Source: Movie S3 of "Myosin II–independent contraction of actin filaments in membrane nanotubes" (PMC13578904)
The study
The authors use optical tweezers or a glass microneedle to pull thin membrane nanotubes (tethers) out of the axons of cultured chick embryo dorsal root ganglion neurons. They measure the force on the tether, image actin inside it, and test drugs and genetic perturbations.

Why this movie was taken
To image actin together with ADF (actin depolymerizing factor, a protein of the ADF/cofilin actin-severing family) in one tether. The neuron was cotransfected with pCAG-Actin-GFP and pCAG-ADF-RFP. The tether was pulled with a trapped polystyrene bead, which was then stuck to the coverslip for confocal imaging. No drug treatment is mentioned. Panels: Actin-GFP (green, upper left), ADF-RFP (red, upper right), bright field (lower left), composite of all three (lower right; green and red overlap looks yellow). The thick diagonal process is the axon; the round object is the bead. The printed clock runs from 00:00:00 to 00:08:14 (read as h:min:s), so about 2 s per frame. Scale bar 10 µm.

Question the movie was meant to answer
How are actin and ADF distributed in the tether over time, and how do the two signals compare?

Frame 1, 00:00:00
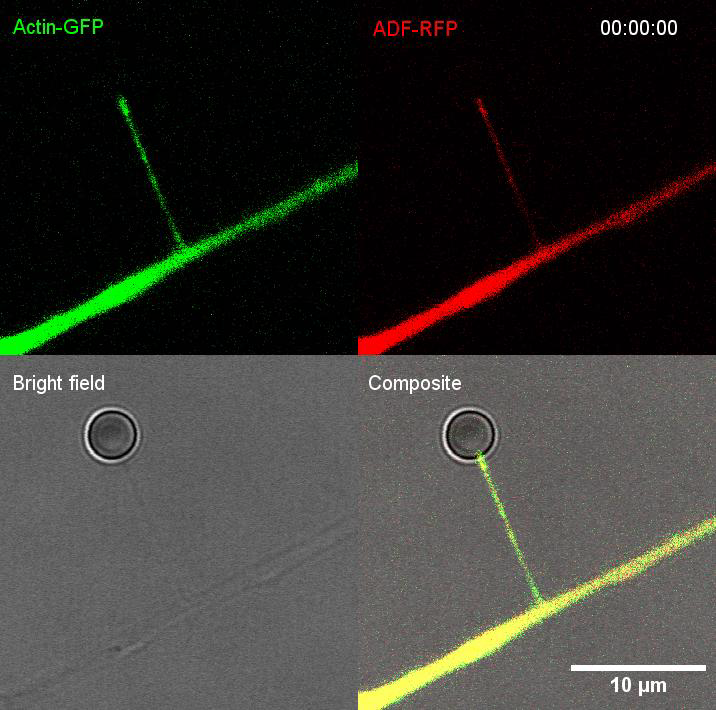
The axon is a tube of plasma membrane held against a cortical skeleton, which in other work is known to consist of spectrin and regularly spaced actin rings around a microtubule core. Pulling on the membrane with a bead draws out a thin lipid tube that can start with little cytoskeleton, and axonal actin may then enter and assemble inside it. ADF binds preferentially to ADP-actin in older filaments, severing them and speeding subunit turnover, so its position relative to actin could show where filaments are ageing or being dismantled.

Here the tether, about 12 µm long, is already populated. Actin-GFP runs from the axonal junction to the bead, unevenly, with its strongest patch at the bead end. ADF-RFP is there too, fainter overall, clearest in the bead-side half and weak near the base. A simple taper from the axon's cytoplasm would be brightest at the base, so actin has probably assembled or been retained distally. Still, neither reporter separates filaments from soluble protein, and the tube is too thin for its width to be resolved. With the bead fixed to the coverslip, tether length should stay nearly constant, so later changes would mainly reflect redistribution or turnover. The time since pulling is not shown.

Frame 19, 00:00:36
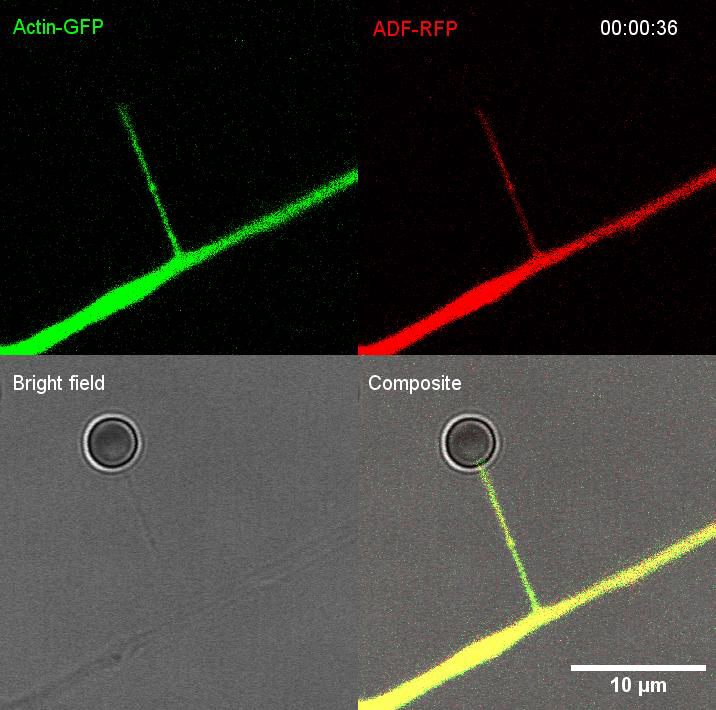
Actin gathers at one spot about midway along the tether and is slowly carried toward the axon. A compact Actin-GFP punctum is distinct by 6 s, about 5.4 µm from the axon, and slides inward to about 4.9 µm by 0:30, roughly 1.5 µm/min, before edging back out by 0:36. The distance from the bead grows as it moves, so this is travel along the tube. A steady drift argues against a freely diffusing blob and would fit a small filament cluster drawn in by retrograde actin flow; a sliding swelling of the tube, or a trapped vesicle, could look similar.

ADF-RFP marks the same spot and moves with it. Its share of the punctum signal, relative to Actin-GFP, roughly doubles between 6 s and 26 s while the neighbouring tether hardly changes. ADF may therefore be binding filaments as they age, but this does not demonstrate severing.

Meanwhile the bead-end actin patch fades and actin near the base looks stronger. The tether becomes visible in bright field, so a focus change could explain part of this gradient shift. The earlier inference that actin was retained distally is weakened. Tether length is essentially unchanged.

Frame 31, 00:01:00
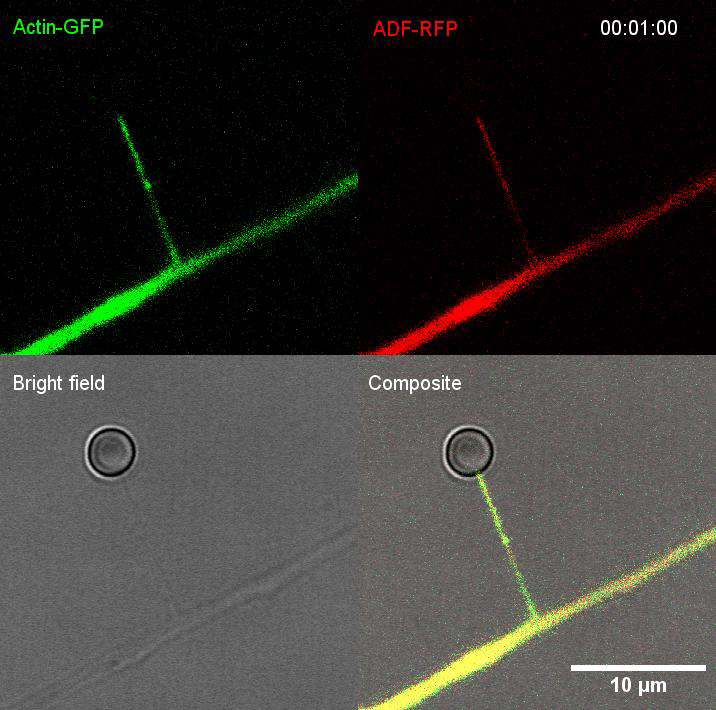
The mid-tether actin cluster reverses and moves toward the bead. The Actin-GFP punctum travels from about 5 to 6 µm from the axon, almost all of it between 0:34 and 0:42, then stays near 6 µm. The bead-to-axon distance hardly changes, so the cluster moved relative to both ends. The outward step, near 7 µm/min, is several times faster than the earlier inward drift, so simple steady retrograde flow does not account for everything. Growth of filaments behind the cluster, release of a compressed or coiled bundle, or a sliding swelling could each push it outward.

ADF-RFP travels with the punctum and is still concentrated there until about 0:58, although its share relative to actin is lower than at its peak around 0:26. That could mean newly added actin with little ADF yet, or some loss of ADF.

From about 0:52, the tether between punctum and axon loses signal in both reporters while the bead-side half keeps it. The neighbouring axon dims by about half over the same seconds as the bead's focus changes, so a tilt in focus probably explains much of this, and filament disassembly cannot be inferred.

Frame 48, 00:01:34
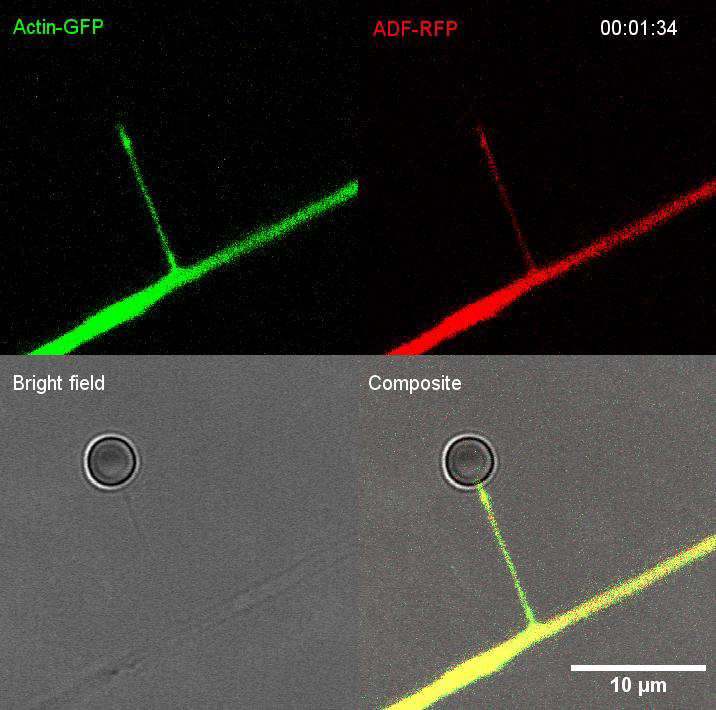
Actin builds up at the bead end while the mid-tether cluster fades in place. The old Actin-GFP punctum stays about 6 µm from the axon until roughly 1:04 and then can no longer be told from the tether. By 1:02 another spot, nearly 2 µm nearer the bead, is visible at the same time, and by 1:04 to 1:08 a patch is already present about 10 µm out. That patch does not travel: it stays within a few tenths of a micrometre and brightens steadily to 1:34, when it is over three times its surroundings. Local assembly near the bead, or capture of small filaments arriving there, fits better than delivery of the old cluster in one run. The spot between the two may be moving outward, but it is too faint to follow with confidence. A growing swelling remains possible.

ADF-RFP is enriched at the bead-end patch too, from about 1:16, but less strongly than actin: the patch carries a smaller ADF share than the tube beside it. Young, ADF-poor filaments would look like this. Actin-GFP returns near the base as the axon brightens in both reporters, supporting focus drift, rather than disassembly, for the earlier loss.

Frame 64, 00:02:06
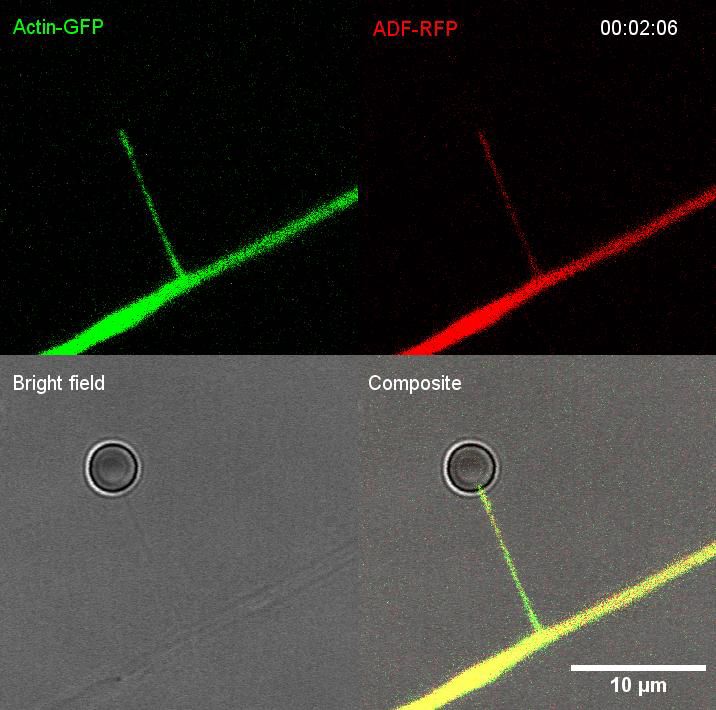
The concentrated actin at the bead end is temporary: it holds for about 10 s and then disperses or leaves, so the bead end is not a lasting trap. The Actin-GFP patch stays about 10 µm from the axon through 1:44, is much weaker by 1:50 and can no longer be told from the rest of the tether by 1:56. Actin-GFP persists from base to bead in a thinner, more even line, so only the local accumulation was lost.

ADF-RFP is enriched in the patch while it lasts and fades with it, with no clear rise beforehand. ADF-driven severing followed by diffusion of short filaments and monomers could act this fast, but a swelling or vesicle that flattened or slipped against the bead would remove both signals together too. No punctum is seen returning toward the axon. The axon near the junction stays bright, so general dimming is unlikely, though a small focus change at the bead end may contribute.

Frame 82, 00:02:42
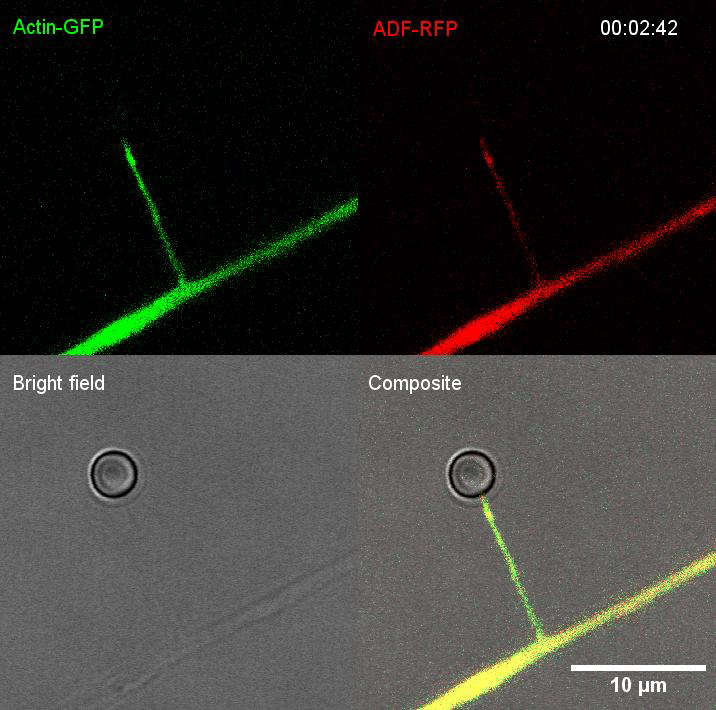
Actin concentrates again at almost the same place near the bead, so this part of the tether seems to be a recurrent site of accumulation. An Actin-GFP punctum is distinct by 2:18, about 10 µm from the axon, strengthens while edging about half a micrometre closer to the bead, and by 2:42 has stretched and begun to move back toward the axon. No punctum is seen travelling out from the axon beforehand, so local assembly or capture of filaments is more likely than delivery. The axon and bead barely change as it appears, which argues against focus alone.

ADF-RFP builds up at the punctum more slowly than actin. Relative to Actin-GFP, its share there rises by more than half between 2:14 and 2:42, including after actin has stopped increasing at about 2:30. That order fits ADF binding filaments as they age, though a display-scaled signal cannot give its affinity. The two coexist for at least 20 s, so ADF's presence does not quickly disperse this actin. A membrane swelling or vesicle remains possible, but would not by itself change the ratio.

A fainter actin spot with some ADF appears about 5.5 µm from the axon from about 2:26. The late dimming of the tether base accompanies dimming of the axon, so probably reflects focus.

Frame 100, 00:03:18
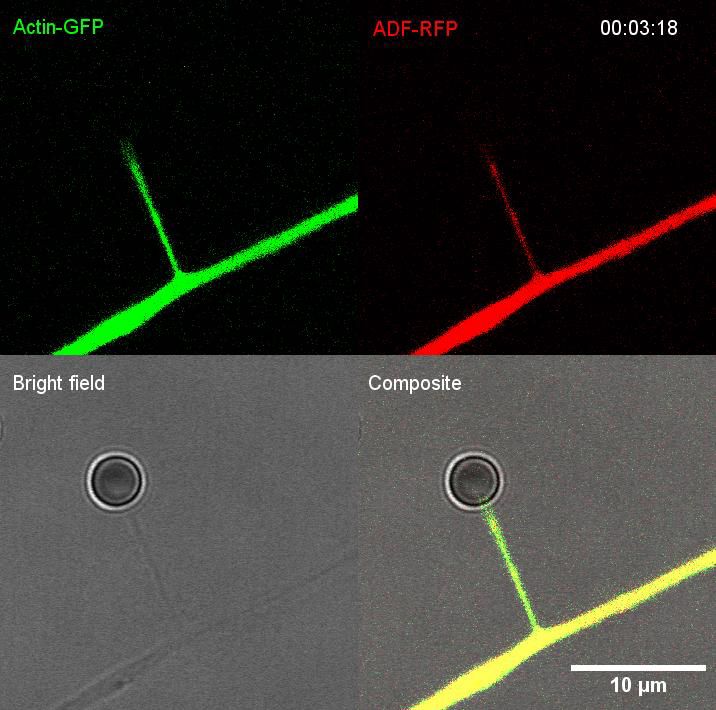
Actin clusters now flow toward the axon all along the tether, and the tether starts to pull the axon toward the bead. The bead-end cluster runs about 1.3 µm inward between 2:40 and 2:54, near 6 µm/min, then creeps on at under 1 µm/min. The fainter mid-tether cluster moves the same way, from about 5.4 to 4.5 µm from the axon, and slows by about 3:08. Distances from the bead grow during the fast phase, so the actin is moving along the tube. Retrograde flow or contraction of a continuous actin bundle would move several clusters together; separate swellings would need a common tension gradient.

ADF-RFP marks both clusters and travels with them, and its share at each is higher than when they first appeared. The actin moving inward is thus comparatively ADF-rich.

From about 2:48 the bead-to-axon distance begins to fall, by about 1 µm at 3:18, and the axon bends toward the bead at the junction. Pulling by tether actin is a plausible cause, since actin moves first, but bead slippage is not excluded. The axon brightens greatly in both reporters over this time, so the stronger basal signal mostly reflects refocusing.

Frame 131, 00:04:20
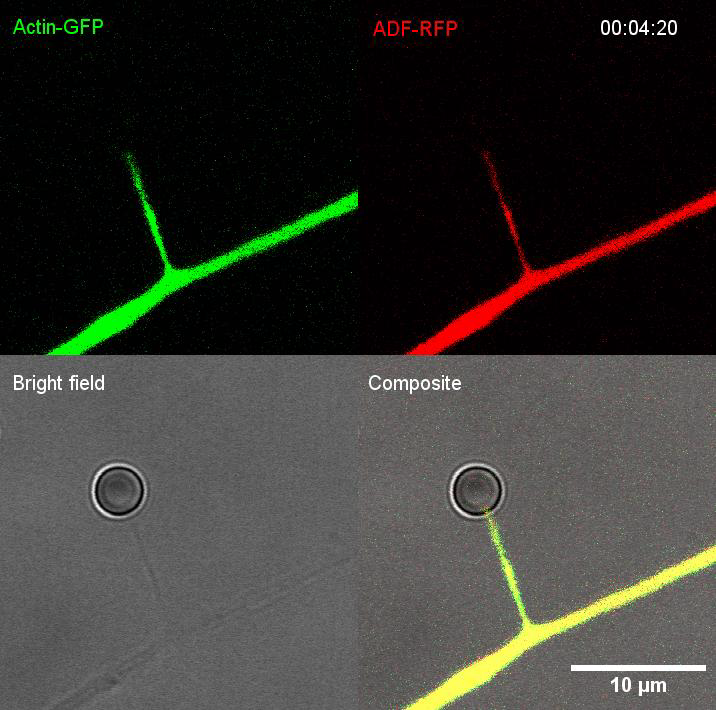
The tether shortens further and pulls the axon into a shallow peak, while an actin-ADF cluster strengthens at mid-tether. The bead-to-axon distance falls by another 1.3 µm or so, at a slowing rate, and levels off at about 4:10; the total is about 2.3 µm. The axon next to the junction rises toward the bead far more than the axon some 13 µm away, so this is a local bend rather than a shift of the whole axon. A bend of this kind needs a pulling force through the tether. In other cells, tethers filled with F-actin coil, shorten and exert traction on a held bead (PMC8960877), and retrograde flow can add to this. Bead slippage toward the axon, or loss of axonal tension, could contribute.

The mid-tether cluster, about 4.5 µm from the axon, keeps its distance from the junction as the tether shortens, so the lost length comes from the bead-side half. From about 3:55 the cluster sharpens. ADF-RFP is strongly enriched there, relative to actin more than in the clusters of the first three minutes, though some actin saturation exaggerates this. A filament bundle carrying ADF, folded or buckled under the contraction, would fit; a swelling remains possible because no membrane marker is shown.

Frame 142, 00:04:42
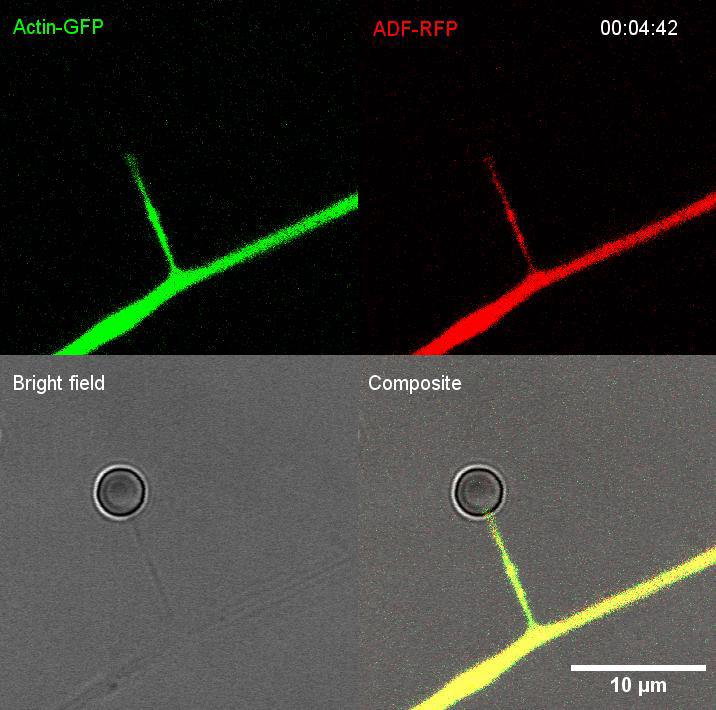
The actin-ADF cluster holds its place while the tether keeps the axon bent. By 4:24 the elongated Actin-GFP patch has condensed into a compact punctum, still about 4.5 µm from the axon, and it remains there to 4:42 with only small changes in outline. This is the same site that has been occupied since about 2:50, so the pair has coexisted for nearly two minutes. ADF-RFP stays strongly enriched there while remaining weak toward the base. Any ADF severing is therefore slow, or is balanced by new assembly or recapture of filaments. In growth cone filopodia, filaments heavily decorated with cofilin can persist as a distinct bundle type (PMC9068697), so stable ADF-bound actin is a real possibility. A bead-like swelling holding soluble protein would also look like this.

The tether has stopped shortening, at roughly 9 to 9.5 µm, and the bend in the axon is steady. The pull of the tether and the resistance of the axon are probably balanced for now, so the cluster's persistence does not depend on continuing retraction.

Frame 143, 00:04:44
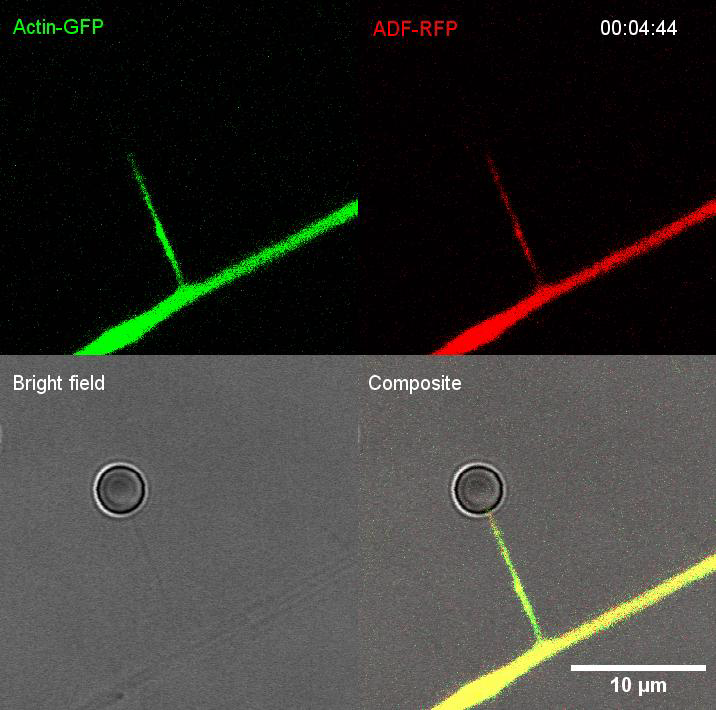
The pull on the axon suddenly drops: the bent axon springs straight, and the tether lengthens by about 1.3 µm within 2 s. The axon near the junction moves about 1.2 µm away from the bead, whereas axon about 13 µm along moves only 0.3 µm, and the angle of the bend returns to its value before shortening began. This is elastic recoil of a deflected axon rather than the axon wandering off, which fits chick sensory axons being under rest tension (PMC7190353). The bead shifts slightly the other way in the same frame, as expected if the tether had been pulling on both ends. The earlier shortening was therefore most likely a contraction that loaded the axon.

The actin-ADF cluster moves with the axon, staying about 4.3 to 4.5 µm from the junction, while its distance from the bead grows by about 1.5 µm. All the added length appears on the bead side, where both reporters fall by roughly 30%, against less than 10% in the axon. Actin linking the cluster to the bead end probably slipped or broke there while the membrane tube stayed intact and drew in lipid; stretching alone would dilute both reporters too. ADF-RFP remains at the cluster, and no severing is seen.

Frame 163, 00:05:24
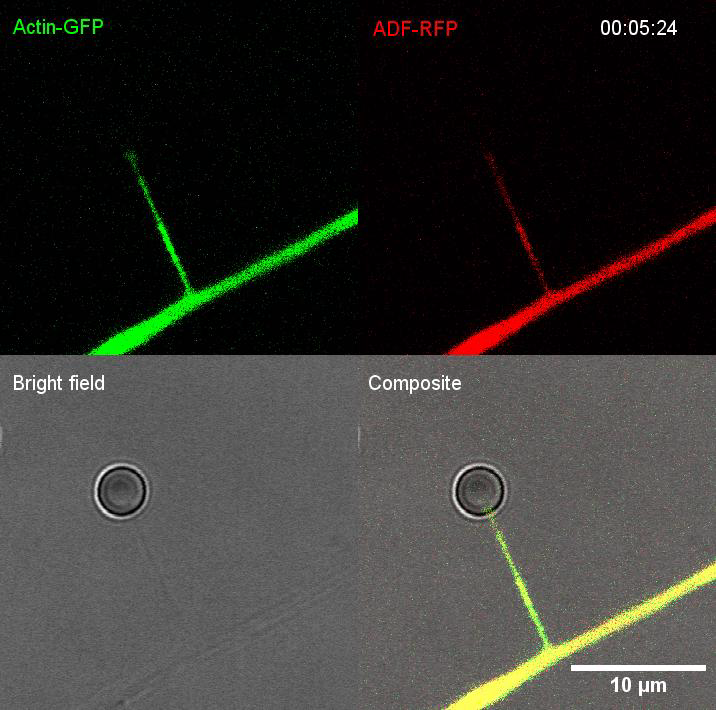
The actin-ADF cluster moves inward and fades while a second cluster appears behind it. From 4:44 to 5:12 the first Actin-GFP punctum goes from about 4.3 to 3 µm from the axon, near 2 µm/min, and is lost by about 5:18. From about 5:08 another concentration is distinct some 5.4 µm out, and at 5:12 the two are visible together. The longer, smoother actin patch at 5:24 is thus the trace of the outgoing cluster plus this new one, which is itself starting inward. Loss of one inward-moving cluster and its replacement farther out is what retrograde flow with fresh assembly or capture toward the bead would give.

ADF-RFP marks both clusters as separate spots, so it labels this succession rather than a single body. As the first one fades, ADF is lost no faster than actin. That does not show severing, but it is compatible with the last filaments there being ADF-bound.

The axon continues to relax away from the bead and the tether lengthens by another half micrometre, much more slowly than the initial recoil. The axon's viscoelasticity probably explains this creep.

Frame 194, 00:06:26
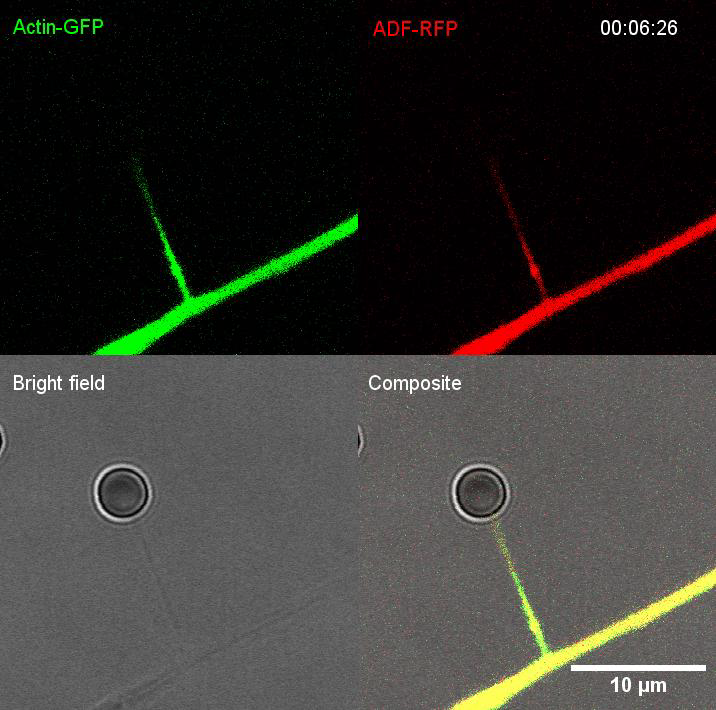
The outer actin-ADF cluster is carried toward the axon, slowing as it nears the junction. It moves from about 5 µm at 5:28 to 3 µm by 5:48, near 5 µm/min at its fastest, then 2.4 µm at 6:08 and 2 µm at 6:26. It averages about 3 µm/min while the tether lengthens only slightly, so it really moves along the tube. A fainter actin patch follows it, running from about 8 to 6 µm between 5:26 and 5:50. Several actin features travelling inward in succession favour retrograde actin flow, as known in filopodia, over a single sliding swelling. Slowing near the base suggests resistance where the tube joins the axon.

ADF-RFP travels with the cluster and becomes a compact, bright spot by about 5:52, while Actin-GFP extends farther along the tube on both sides. ADF's share at the cluster rises as it moves, against a steady share in the neighbouring tube. Up to half the actin pixels there are saturated, which exaggerates the rise, but two unsaturated clusters earlier showed the same direction of change. ADF gathering on ageing filaments is the simplest reading. The cluster brightens rather than disperses meanwhile, so no severing is evident.

Both reporters fade near the bead as focus changes, so distal actin loss cannot be inferred.

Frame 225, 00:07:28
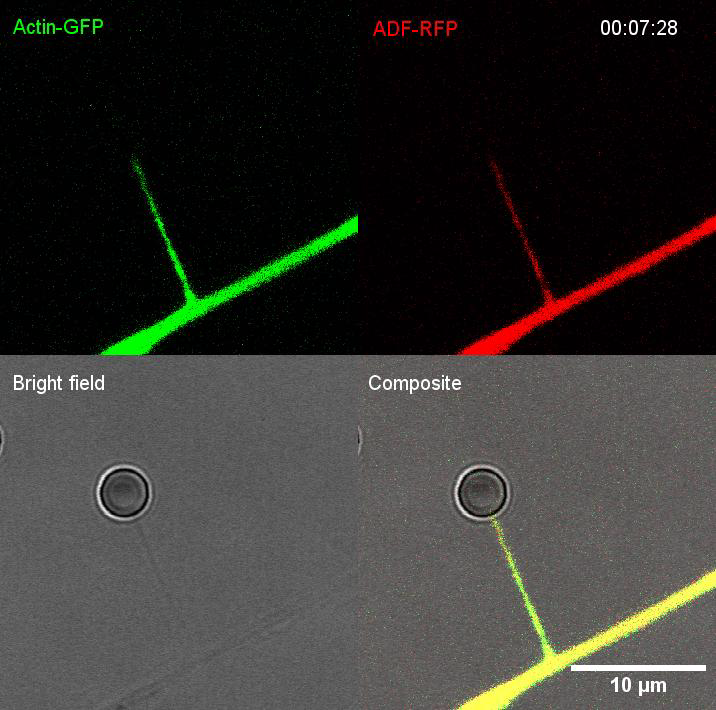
The actin-ADF cluster near the junction loosens and is lost, while the tether stays filled with actin. At 6:26 to 6:36 the Actin-GFP cluster, about 2 µm from the axon, spreads outward along the tube; by 6:56 only a basal thickening remains. The axon dims in both reporters from about 6:40, but it is bright again at 7:28 without the compact cluster returning, so focus alone cannot explain the loss.

ADF-RFP was strongly concentrated at this cluster well before it dispersed, and its spot stays compact for several seconds after actin begins to spread. ADF is thus in the right place, ahead of time, to help dismantle it. The cluster had persisted with ADF for tens of seconds, however, and entry into the axon or unfolding of a coiled bundle could equally remove it, so severing is still not shown.

At 7:28 actin remains densest in the axon-side half, with a weak actin-ADF patch about 2.5 µm from the axon, and thinner toward the bead. A small actin spot with some ADF has appeared about 6 µm out since 7:22. Local accumulation therefore continues after the large cluster has gone, and tether length is nearly constant.

